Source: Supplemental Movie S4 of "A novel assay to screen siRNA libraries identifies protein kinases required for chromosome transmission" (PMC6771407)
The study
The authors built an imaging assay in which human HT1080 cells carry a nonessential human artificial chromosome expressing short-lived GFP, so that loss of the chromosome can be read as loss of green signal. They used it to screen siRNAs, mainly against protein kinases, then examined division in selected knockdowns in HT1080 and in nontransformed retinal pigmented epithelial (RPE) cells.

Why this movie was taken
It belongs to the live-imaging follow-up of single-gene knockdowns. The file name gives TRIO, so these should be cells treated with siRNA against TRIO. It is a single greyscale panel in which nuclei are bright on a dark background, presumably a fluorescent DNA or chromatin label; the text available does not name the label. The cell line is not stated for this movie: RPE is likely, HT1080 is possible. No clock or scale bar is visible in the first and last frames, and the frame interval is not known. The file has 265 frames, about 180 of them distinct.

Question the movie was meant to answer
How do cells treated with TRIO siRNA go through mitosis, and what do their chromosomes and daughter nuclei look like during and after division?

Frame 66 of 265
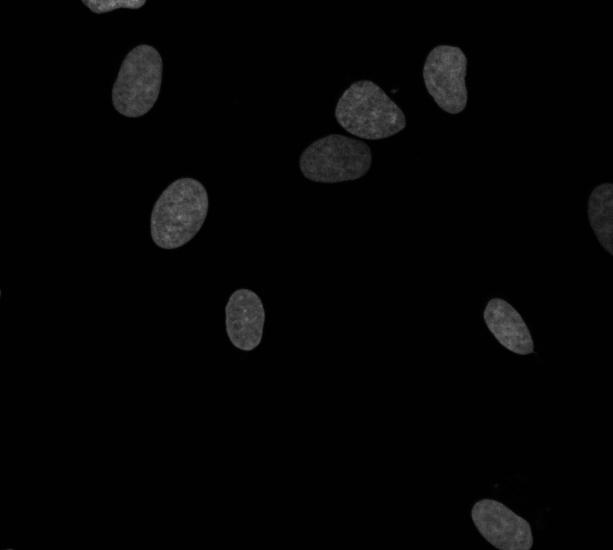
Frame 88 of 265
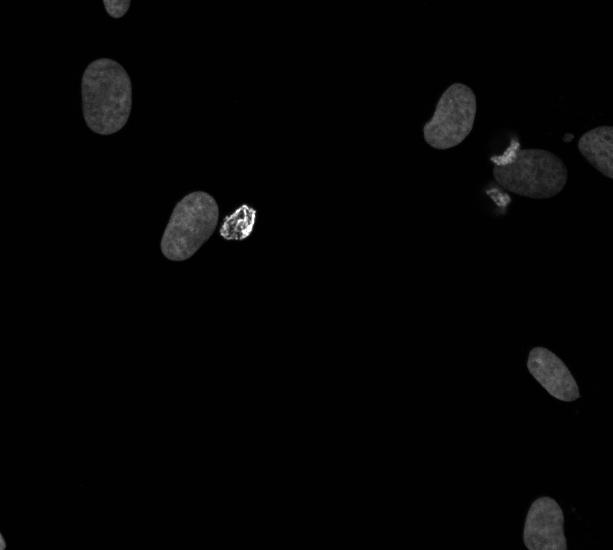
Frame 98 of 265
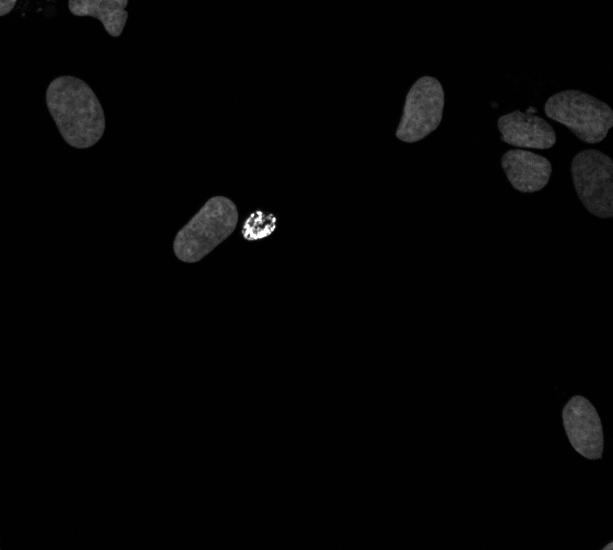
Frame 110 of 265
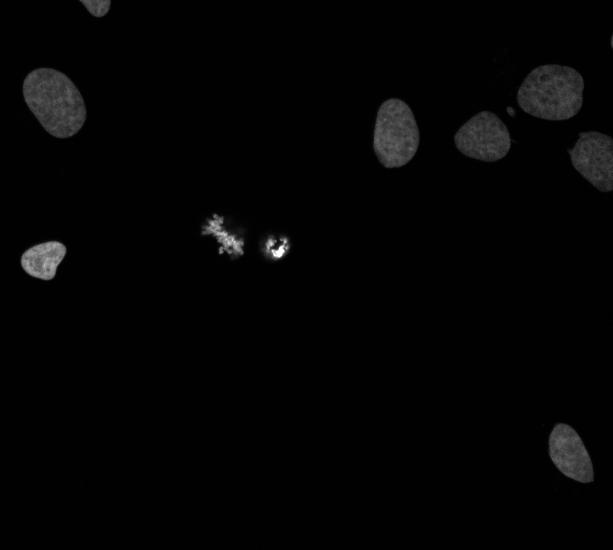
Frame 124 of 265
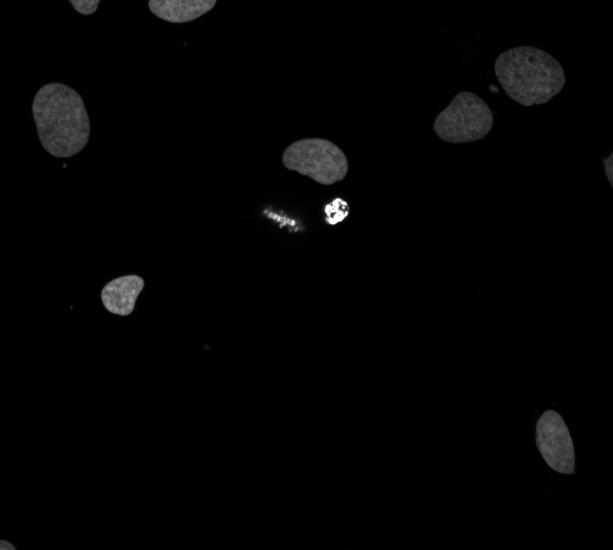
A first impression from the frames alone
A nucleus keeps a stable set of finger-like lobes for about 100 frames while it bends. Seen: about five or six lobes persist from 147 to 245. The nucleus arches, swings one lobe out and arches again, but it neither splits nor smooths. Another nucleus's cleft formed and filled within about 15 frames (229-245), so the lobe boundaries here behave as built-in structure and not as passing cytoskeletal dents. Inference: the lobes may be partly fused karyomeres, built around scattered chromosome groups after a faulty, multipolar or slipped mitosis. The early brightness, fading with time, would fit recent mitotic exit. A lamin defect, polyploidy or an altered actin and microtubule load are alternatives. The birth was not seen.

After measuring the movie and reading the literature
One nucleus keeps a chain of finger-like lobes
In cells treated to lower TRIO, one nucleus of all those in view carries three to five clefts between finger-like lobes to the end of the movie; how it formed was not filmed, and a similar lobed nucleus appears after a different knockdown.

What cannot be tested comes first. The division that made this nucleus was not filmed, nothing marks its envelope, centrosomes or cytoskeleton, and no control movie is clearly from the same imaging batch. Its cause is therefore open.

What is seen is one nucleus. In 91 of 91 frames from 175 to 265 it carries three to five deep clefts, and in 46 tracked frames from 145 to 195 likewise. Solidity is 0.80-0.90, against about 0.97-0.98 for ordinary nuclei. It bends, swings an end lobe and touches neighbours without splitting. It softens a little, from about 0.83 to 0.88.

The first reader missed its entry. At 57-61 it is compact, bright and crinkled; a notch opens at 61-63 and an arch follows. Two daughters followed after birth in this movie also begin small and bright and then grow and dim. I infer that the nucleus had recently divided. However, at 62 only one cleft is measurable, so the chain of lobes appeared between 63 and 145, mostly cut off by the frame. This leaves lobing in interphase open and gives no support to karyomeres, because the young nucleus was one mass. Identity across 57-145 is inferred, although an object sits at that place on the edge in all 90 frames. Brightness later rises again, so it is a poor clock.

Two measurements go against the post-mitotic story. Of five divisions that I followed by eye here, none gave a durable chain of lobes. The frame-178 daughter dropped to solidity 0.917 and recovered to 0.96. The same track also shows that its cleft never filled at 229-245, as the reader thought; depth stayed near 0.07-0.09.

The shape is not specific to TRIO. STK38 has one very similar nucleus from frame 20 to 210. A crude count flags 35 of 273 outlines in PINK1, 21 of 204 in STK38, 14 of 159 in IRAK1, 6 of 89 in TRIO, 4 of 176 in TAOK1 and 1 of 184 in control. Outlines repeat cells, four TRIO hits are this nucleus, and the TAOK1 and control hits look ordinary. Those two movies have 408 frames instead of 265 and look different, so batch and treatment cannot be separated.

The passages and figures of the source that I read concern lagging chromosomes, bridges and micronuclei, not lobes. In RPE-1 cells, excess TPX2 makes doughnut nuclei that persist after normal-looking divisions. This is one documented example of a familiar kind of misshapen nucleus.

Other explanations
1. An already formed nucleus became lobed in interphase (about 0.2). For: solidity 0.979 at 60 falling to 0.938 at 63, one cleft at 62, five by 145. Against: size, brightness and texture at 58-61 look post-mitotic. The two readings overlap if lobing happens in G1.
2. Partly fused karyomeres after multipolar or slipped mitosis (about 0.15). For: similar-sized lobes. Against: one compact mass at 57-61; the 5 divisions seen gave two masses each. The test, seeing the mother's mitosis, cannot be run.
3. Microtubule or actin shaping, linked or not to TRIO as a Rho-family exchange factor (about 0.1 as sole cause). For: deep concave side. Against TRIO specificity: STK38 has the same shape. No cytoskeletal label.
4. Lamin weakness, ploidy, transfection stress or cell history (can coexist; sole cause about 0.05). For: multilobed nuclei already present in frame 1 of PINK1 and STK38. Untested.
5. Overlap, focus or edge artefact: rejected for 145-265, where the lobes move as one body and stay in full view.

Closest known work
Opened: PMC7072206. In RPE-1 cells, excess TPX2 leaves microtubules in telophase and nuclei reform as doughnuts; the shape persists into interphase after mostly normal-looking divisions and depends on passing through division. Same: a durable abnormal nuclear shape that can arise without missegregation. Differs: doughnuts, not a chain of lobes; overexpression, not siRNA; birth shown there and not here.
Not opened, abstract opening only: PMC13761373, nuclear blebs typically form within 12 h of mitotic exit and can be long-lived, but are blebs; PMC10041653, PP6 loss gives loose anaphase chromosomes and defective nuclear structure; PMC13327547, progerin lobular nuclei shaped by division; PMC6468536, emerin in nuclear reassembly.
Left as new: only a time record of one lobed nucleus under TRIO siRNA. My TRIO searches returned no such paper, which is weak evidence.

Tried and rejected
First lobe count over all movies was spoiled by nucleoli, dim edges and mitotic cells; a slow version printed nothing. The replacement finds visible lobed nuclei but repeats cells and also calls touching pairs and mitoses, so it gives no per-cell rate and no significance test was made. The first tracker lost the nucleus after 195; an overlap tracker reached 265. The control-daughter measurement failed in a check and was rerun in a check, where it contradicted the reader's filled cleft and my own earlier statement that this daughter rounds up fully. Ploidy from summed brightness was not attempted across cells because label level varies.

